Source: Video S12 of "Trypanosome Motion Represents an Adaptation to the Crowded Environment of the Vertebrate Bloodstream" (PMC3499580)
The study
The authors use high-speed microscopy, micropillar arrays and computer simulation to work out how bloodstream-form Trypanosoma brucei brucei (wild type, strain 427) swims and how its surroundings affect this. Each cell has one flagellum, which emerges from the flagellar pocket, runs attached along the body and ends in a free tip at the anterior end.

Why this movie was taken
To follow individual flagellar waves along one cell swimming without confining obstacles. It is an annotated, slowed-down, high-speed transmitted-light (unstained, greyscale) recording. The main panel is the movie. Blue >>> marks waves travelling from flagellar tip to base; yellow <<< marks waves from base to tip. These marks and text labels were added by the authors. The inset at lower right is a still projection of the cell's track, with white arrows for direction of movement and a box linked to the main panel. The printed clock T is in milliseconds, from about 75 to 4962 ms in the usable frames. Frame rate, medium and scale are not stated for this movie.

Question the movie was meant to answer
How does the direction in which waves travel along the flagellum relate to how the cell moves over time?

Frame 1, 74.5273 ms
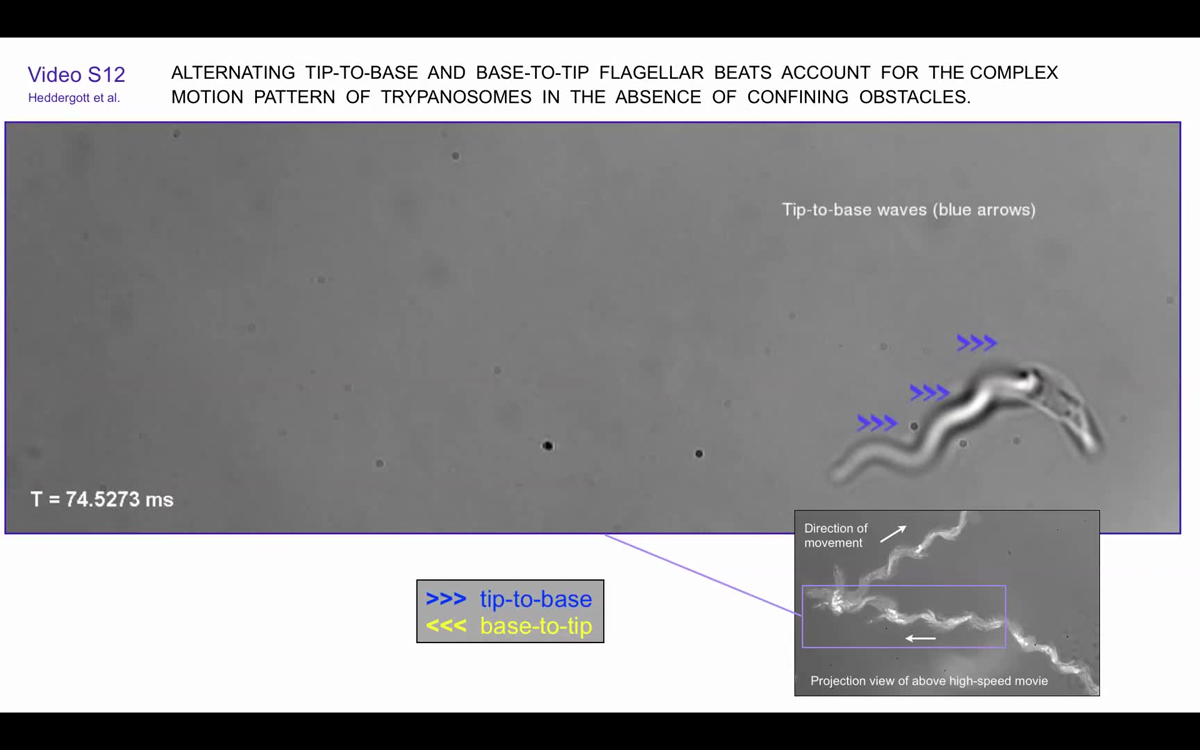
This bloodstream-form trypanosome swims with a single flagellum bound along its elongated, microtubule-stiffened body, so each flagellar wave also bends the cell. From other work, dynein motors slide the axoneme's microtubule doublets to make these bends, and the paraflagellar rod runs alongside. At this scale viscosity dominates and coasting is negligible, so thrust depends on which way the waves travel. Waves running from tip to base push fluid toward the posterior and drive the cell flagellar tip first; base-to-tip waves should oppose or reverse that. The experiment asks whether switching between the two explains how an unconfined cell runs, stalls and turns. The inset's track, with two wavy runs joined at a compact, overlapping region, suggests the path includes a reorientation.

Now the cell is in the tip-to-base state, according to the authors' marks. Its slender anterior end carries several bends at once, consistent with a train of waves rather than a single stroke, while the thicker posterior, with visible internal structure, bends in a broader arc. The greater bulk and stiffness there probably limit tight bending, although the cell's three-dimensional twist could also contribute. A single frame cannot show wave travel or displacement; the prediction is forward swimming, thin end leading.

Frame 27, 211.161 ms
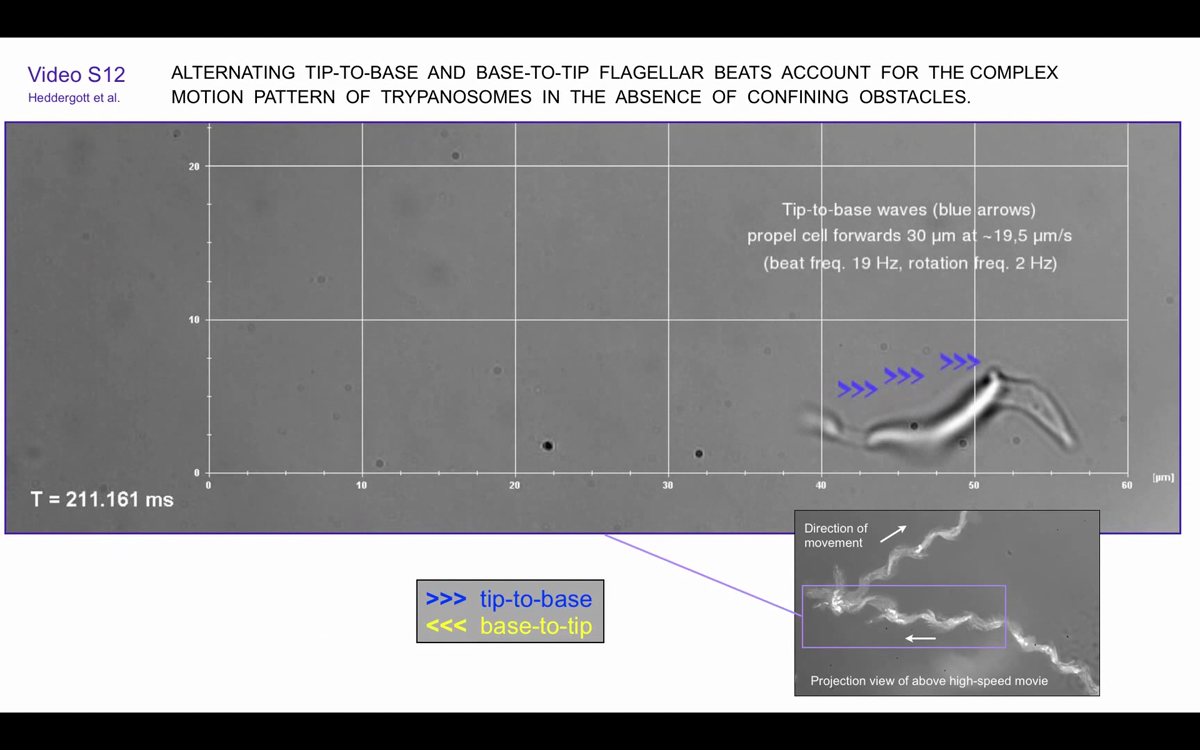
The cell is swimming forward, flagellar tip leading, because bends that form at the tip travel back toward the base and push fluid rearward. One bend can be followed: it curls the tip at about 99 ms, then moves back along the anterior body at roughly 70 µm/s (my estimate from the newly shown scale). A new bend has formed at the tip by about 149 ms, a spacing of roughly 50 ms that fits the authors' 19 Hz beat.

Meanwhile the whole cell advances only about 1.5–2.5 µm, a little under the 2.7 µm expected from their 19.5 µm/s. At those rates each beat gains about 1 µm, a small step typical of viscous swimming.

The large posterior bend persists as anterior waves pass, suggesting the thicker body damps them. By the end, the tip region fades out of focus and the posterior looks smoother; both fit the cell rolling, about a quarter turn at the stated 2 Hz, though the frames alone don't prove rotation.

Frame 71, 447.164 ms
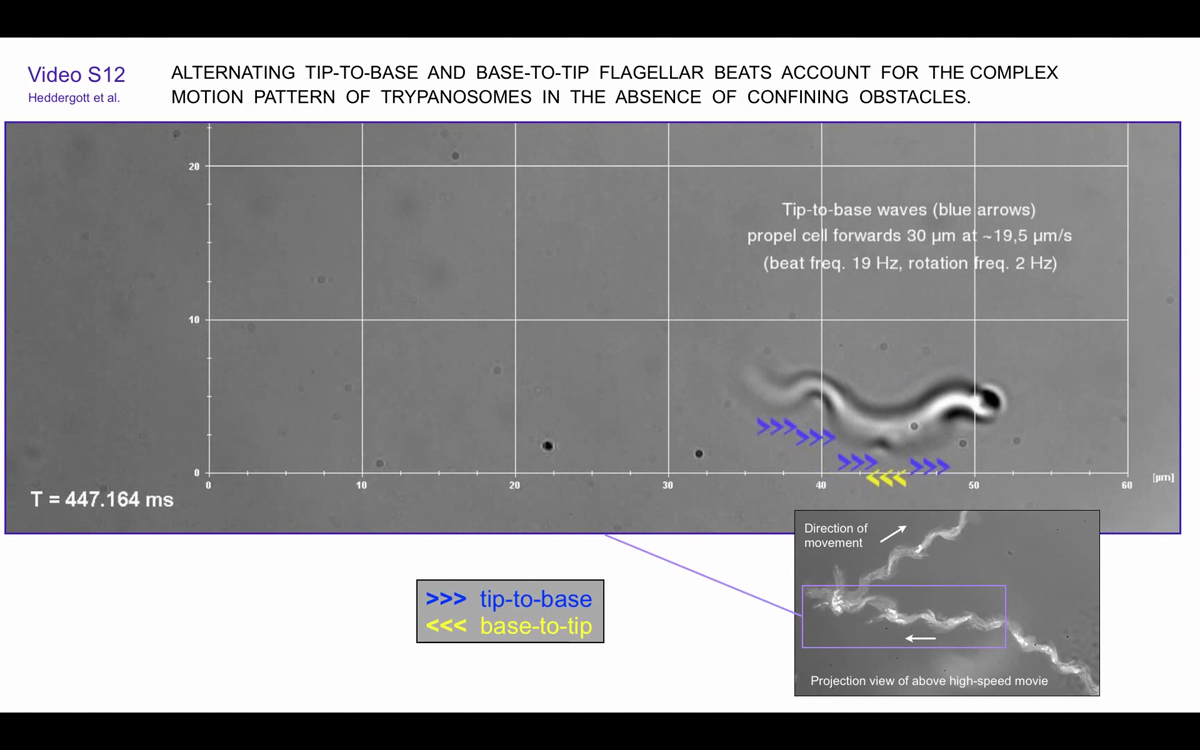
The cell keeps swimming flagellar tip first, because the marked tip-to-base waves still dominate. Its two ends move forward by roughly 4–5 µm in 236 ms, matching the 4.6 µm expected at 19.5 µm/s.

The body is also rolling. The posterior end extends sideways as a bent, tapering profile, shortens steadily until about 400 ms, and by 422 ms is a compact, dark, refractile knob, as expected if it now points along the optical axis. A bent posterior carried around by rotation explains this better than real shortening, and suggests that part of the persistent bend is body shape rather than damping alone. The stated 2 Hz predicts nearly half a turn; a single view cannot measure the angle.

At 422 ms the authors first mark a base-to-tip wave, mid-body, among continuing tip-to-base waves. Bends may therefore be able to start away from the tip, or partly reflect where waves meet the thicker body (my guess). One such counterwave has not visibly reversed the cell, so reversal probably needs base-to-tip beating to become dominant.

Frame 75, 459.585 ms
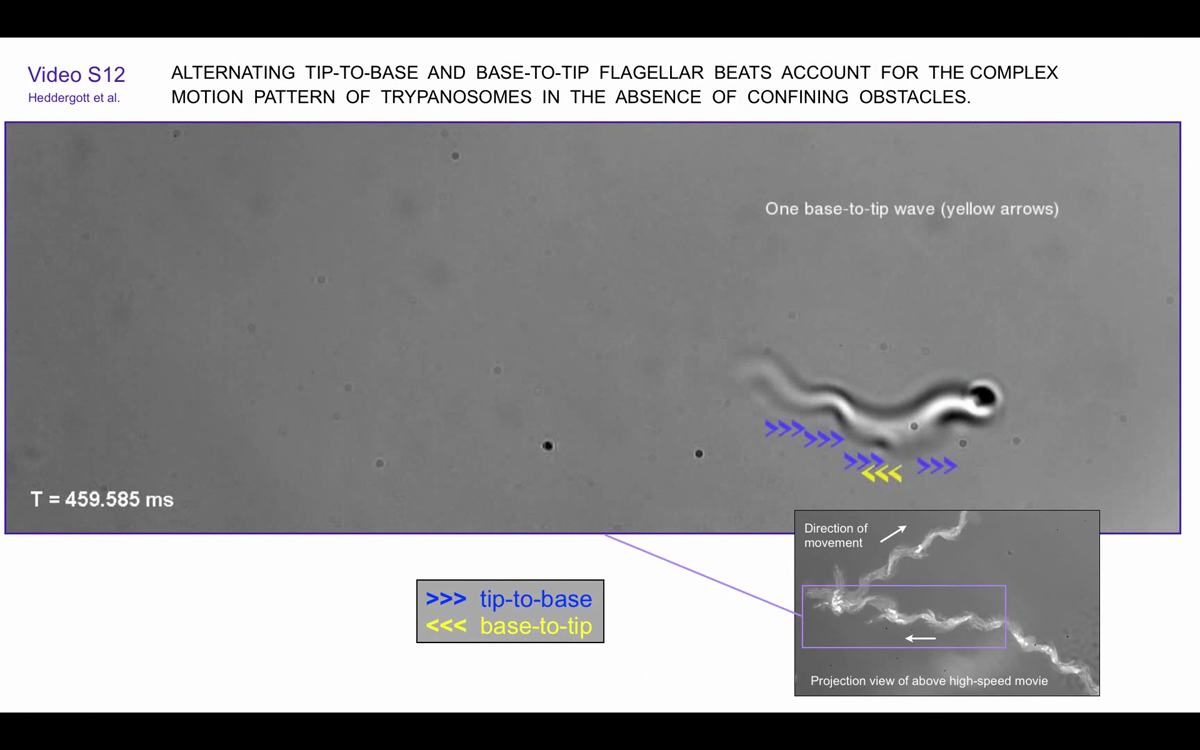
The forward beat continues as one base-to-tip wave, now labelled by the authors as a single event, crosses the mid-body. Only about 12 ms has passed, roughly a quarter of a beat. The anterior bend flattens and shifts about 1 µm toward the base, in line with the earlier 70 µm/s estimate, while the posterior end advances about 0.3–0.5 µm. Tip-to-base thrust therefore still outweighs the countercurrent wave.

The countercurrent wave itself is not distinct: its mark shifts tipward by only about 0.3 µm, no more than the cell advances, so its direction here rests on the authors' tracking. The small mid-body bulge beside it stays almost still as the anterior bend approaches. The two waves may be about to meet and partly cancel, but no collision is visible yet.

The posterior remains a compact refractile knob, as expected if rolling at 2 Hz turned it only about 9°.

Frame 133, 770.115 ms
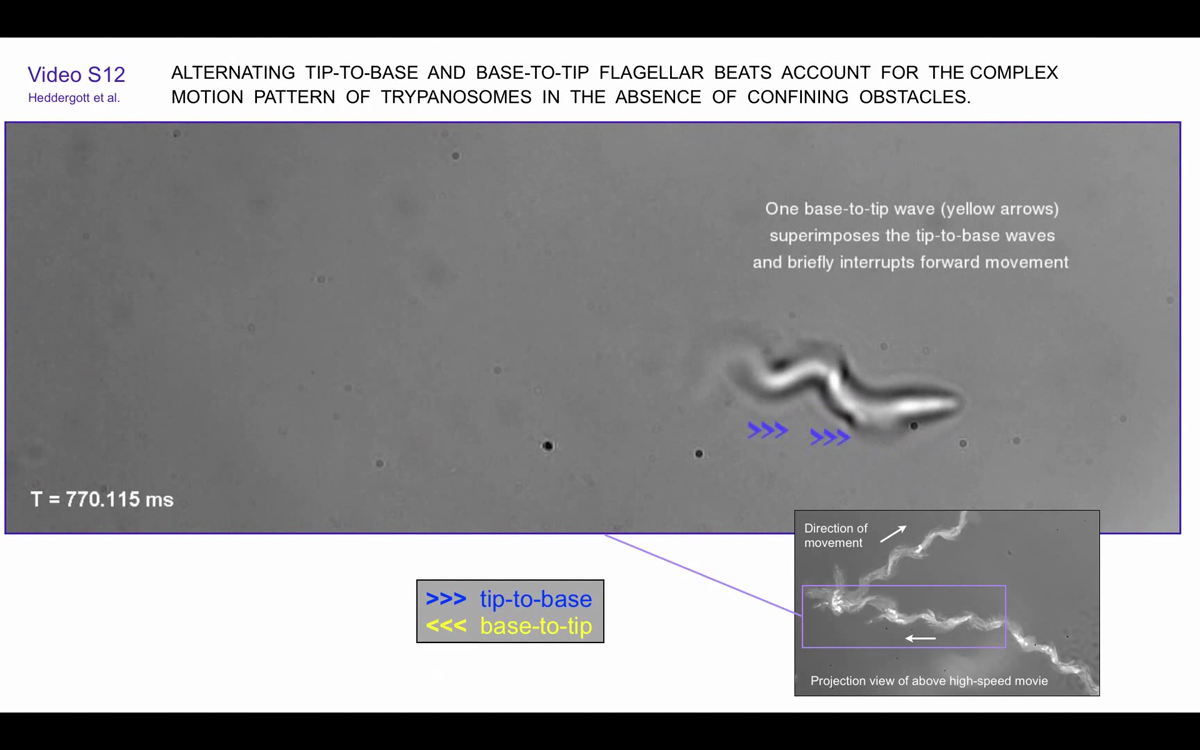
The cell slows for about a quarter of a second because one base-to-tip wave crosses the anterior body against the forward beat. The wave's mark moves tipward until about 733 ms, covering roughly 8 µm at about 30 µm/s, less than half the forward-wave speed. Tip-to-base waves remain marked on both sides of it, so the flagellum seems to carry both directions at once, with no clear mutual cancellation.

The flagellar tip makes no net headway between about 500 and 730 ms, while the body behind it still creeps forward at about 11 µm/s, roughly half the running speed, with the posterior end almost still for part of that time. The cell therefore gains only about 3 µm overall, half the 6 µm expected. As the counterwave nears the tip, the anterior flagellum swings into a tall arch, probably where opposing bends add. By 770 ms only tip-to-base waves are marked and tight anterior bends have returned: an interruption, not a reversal.

The posterior stays knob-like until about 570 ms, then reappears as a tapered end. That fits continued rolling, perhaps slowed during the stall, though posterior bending could contribute; its unfolding also exaggerates the posterior end's pause.

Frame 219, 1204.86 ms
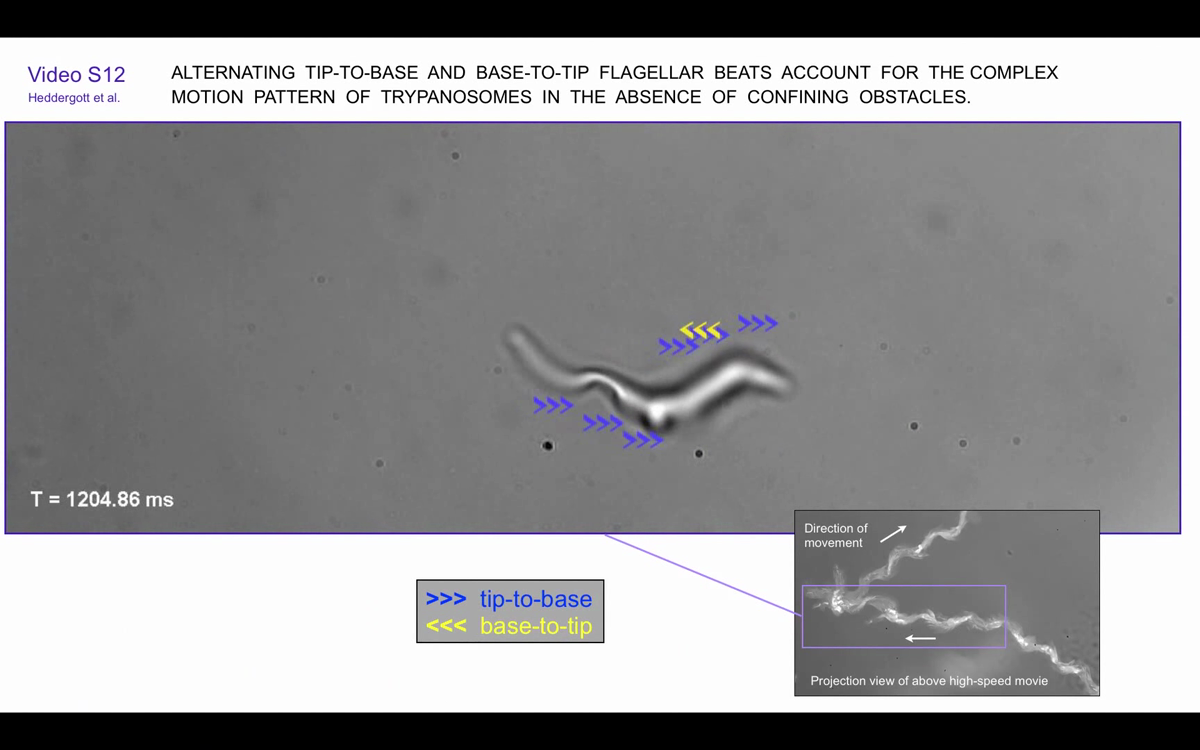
The cell has recovered from its stall and runs forward again, flagellar tip leading, advancing a little over half its own length as repeated tip-to-base waves pass along it. It moves fastest until about 920 ms, at roughly 35 µm/s, then slows to roughly 60% of that pace without stopping.

A second base-to-tip wave is marked from about 1019 ms, again starting in the thicker posterior half rather than at the tip. Its mark moves tipward at about 35 µm/s while the cell itself advances at about 21 µm/s, so it travels along the body at only about 14 µm/s, with tip-to-base waves continuing on both sides. It therefore seems too weak to reverse the cell. The slowing is already apparent by 994 ms, before this wave is marked, so changing posture or an earlier, undetected start may contribute.

The flagellar tip comes into sharp focus by about 1056 ms and swings to the opposite side of the path by 1143 ms. Rolling of the bent body probably contributes, alongside the beat.

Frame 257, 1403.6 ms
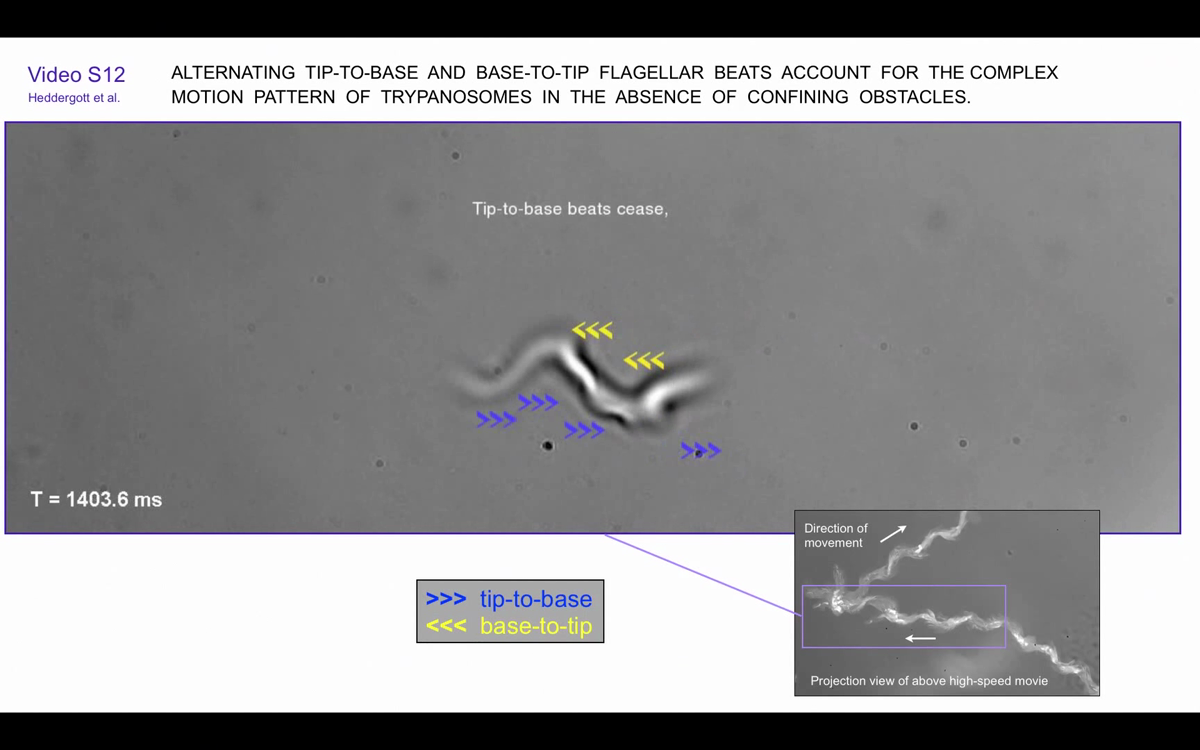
The forward drive is starting to falter as base-to-tip activity builds. The cell still moves tip first, but over the first 100 ms both ends advance equally. Over the next 100 ms the tip gains only about a third as much while the posterior keeps coming up behind, so the body becomes more folded in projection. Rolling may contribute to that shortening.

The countercurrent wave marked since about 1019 ms creeps on toward the tip, and a second is marked behind it from about 1366 ms, the first time two are marked together. Tip-to-base waves have not stopped: the tip still forms bends, and another wave is marked there by 1404 ms. The authors' "cease" caption therefore anticipates the switch.

The deep mid-body bend stays almost fixed relative to the surroundings while the cell threads forward through it, so it shifts toward the posterior along the body. Wave initiation is probably beginning to pass from the tip to proximal axoneme; in *Leishmania*, loss of the distal outer-arm dynein docking complex makes tip-to-base beating rarer and base-to-tip beating commoner (PMC11971395).

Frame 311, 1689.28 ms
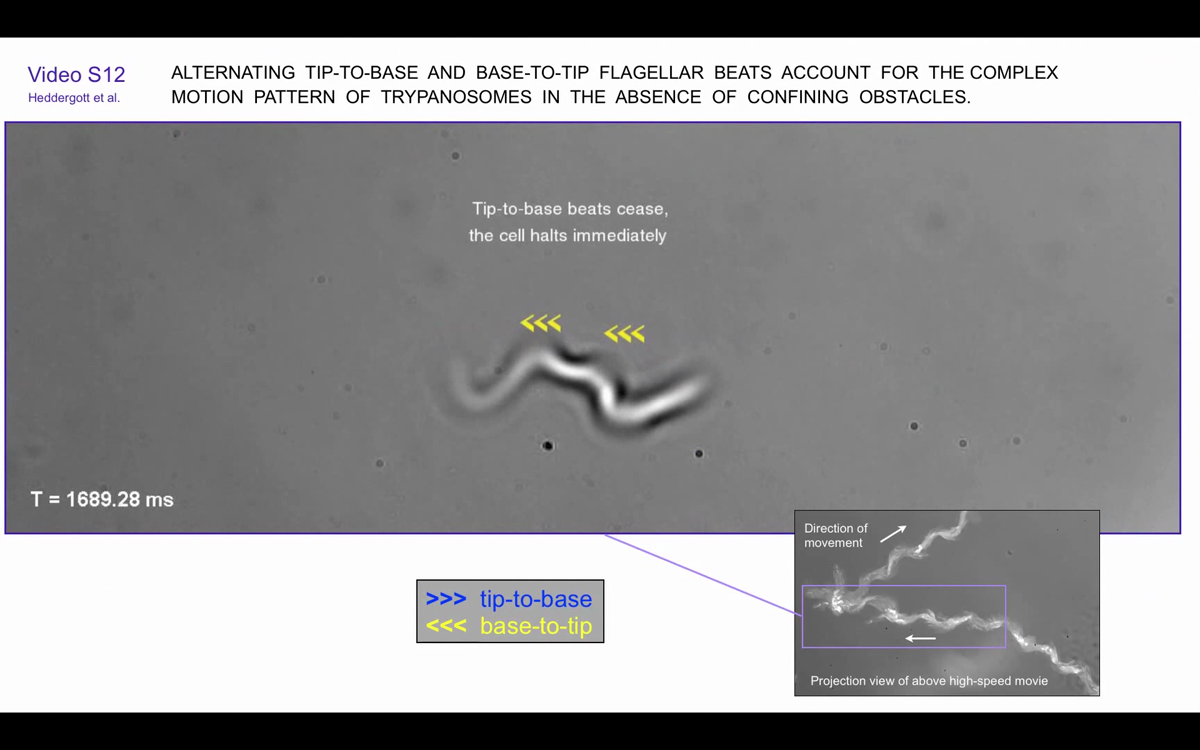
The cell stops running and backs up as its flagellum switches from tip-started to base-started waves. The last tip-to-base wave is marked until about 1490 ms, and only base-to-tip waves remain by 1503 ms. Both ends still advance until about 1510 ms, so forward motion ends within a few tens of milliseconds of its driving waves, as expected where viscosity prevents coasting.

A third base-to-tip wave is marked near the posterior end at about 1515 ms, and the cell then drifts posterior-first by about 2 µm by 1689 ms, while the anterior crest shifts tipward: slow reversal rather than a pure halt. Changing tip curl and rolling probably exaggerate the shift of the ends. At 1503 ms the posterior is foreshortened, and at 1553 ms the tip briefly appears as a bright spot, probably pointing along the optical axis.

Successive base-to-tip waves follow one another by roughly 120–190 ms, or 5–8 Hz by my estimate, against 19 Hz for the forward beat. That slower beat probably explains the slower backward drive. Calcium triggers such switching in demembranated *Crithidia* (PMC5110981), but the trigger here is unknown.

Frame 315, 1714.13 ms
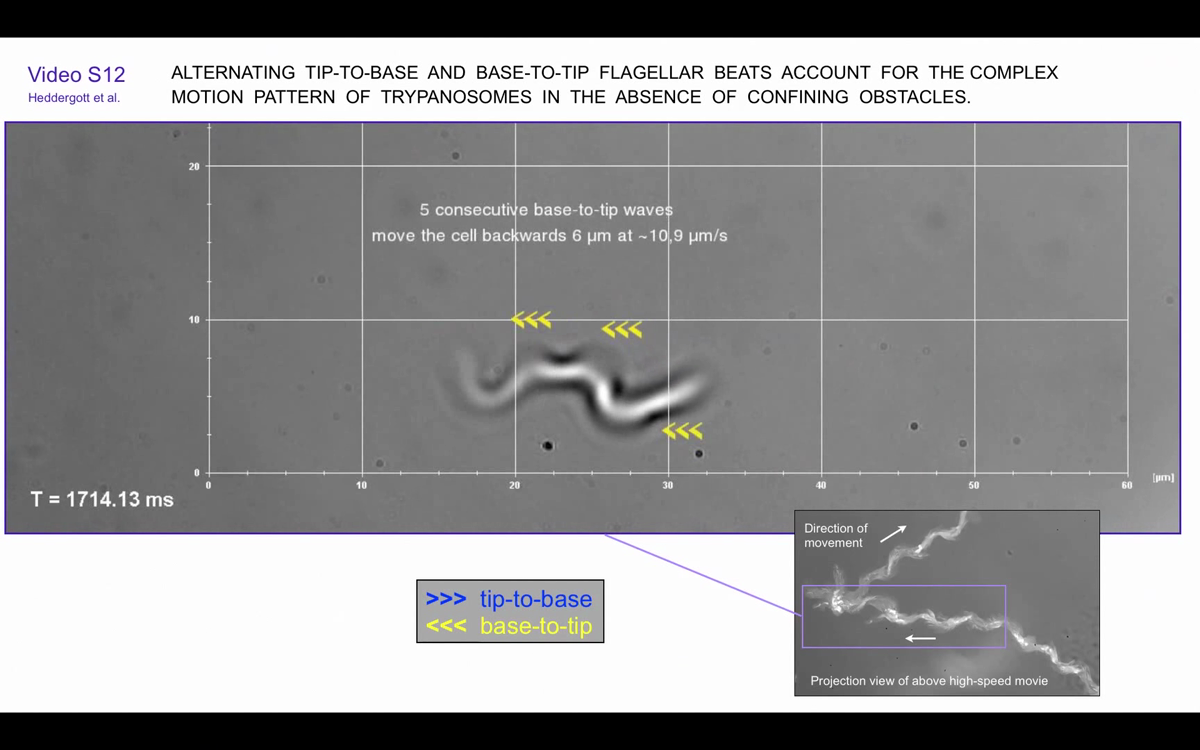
The cell remains in its base-driven, backing state, with base-to-tip waves now queued along the body: a new one is marked near the posterior end, about 4 and 10 µm behind the two already travelling. No distinct bend is visible beside this mark yet, as expected for a small new wave in the thick, stiff posterior. Over 25 ms the leading mark moves tipward about 0.6 µm and the anterior crest spreads into a flatter arch, while the bend nearest the tip shifts slightly posterior-ward. The posterior end barely moves, but the authors' 10.9 µm/s predicts only about 0.3 µm, too little to judge from a bending cell.

Their caption gives 6 µm for five waves, about 1.2 µm each, similar to my estimate for a forward beat. Backing is therefore probably slow because waves are fewer, rather than much weaker individually. Five waves in roughly 550 ms would mean 9 Hz, yet recent new waves have been marked some 150–200 ms apart, so the count probably includes waves that were already underway when backing began.

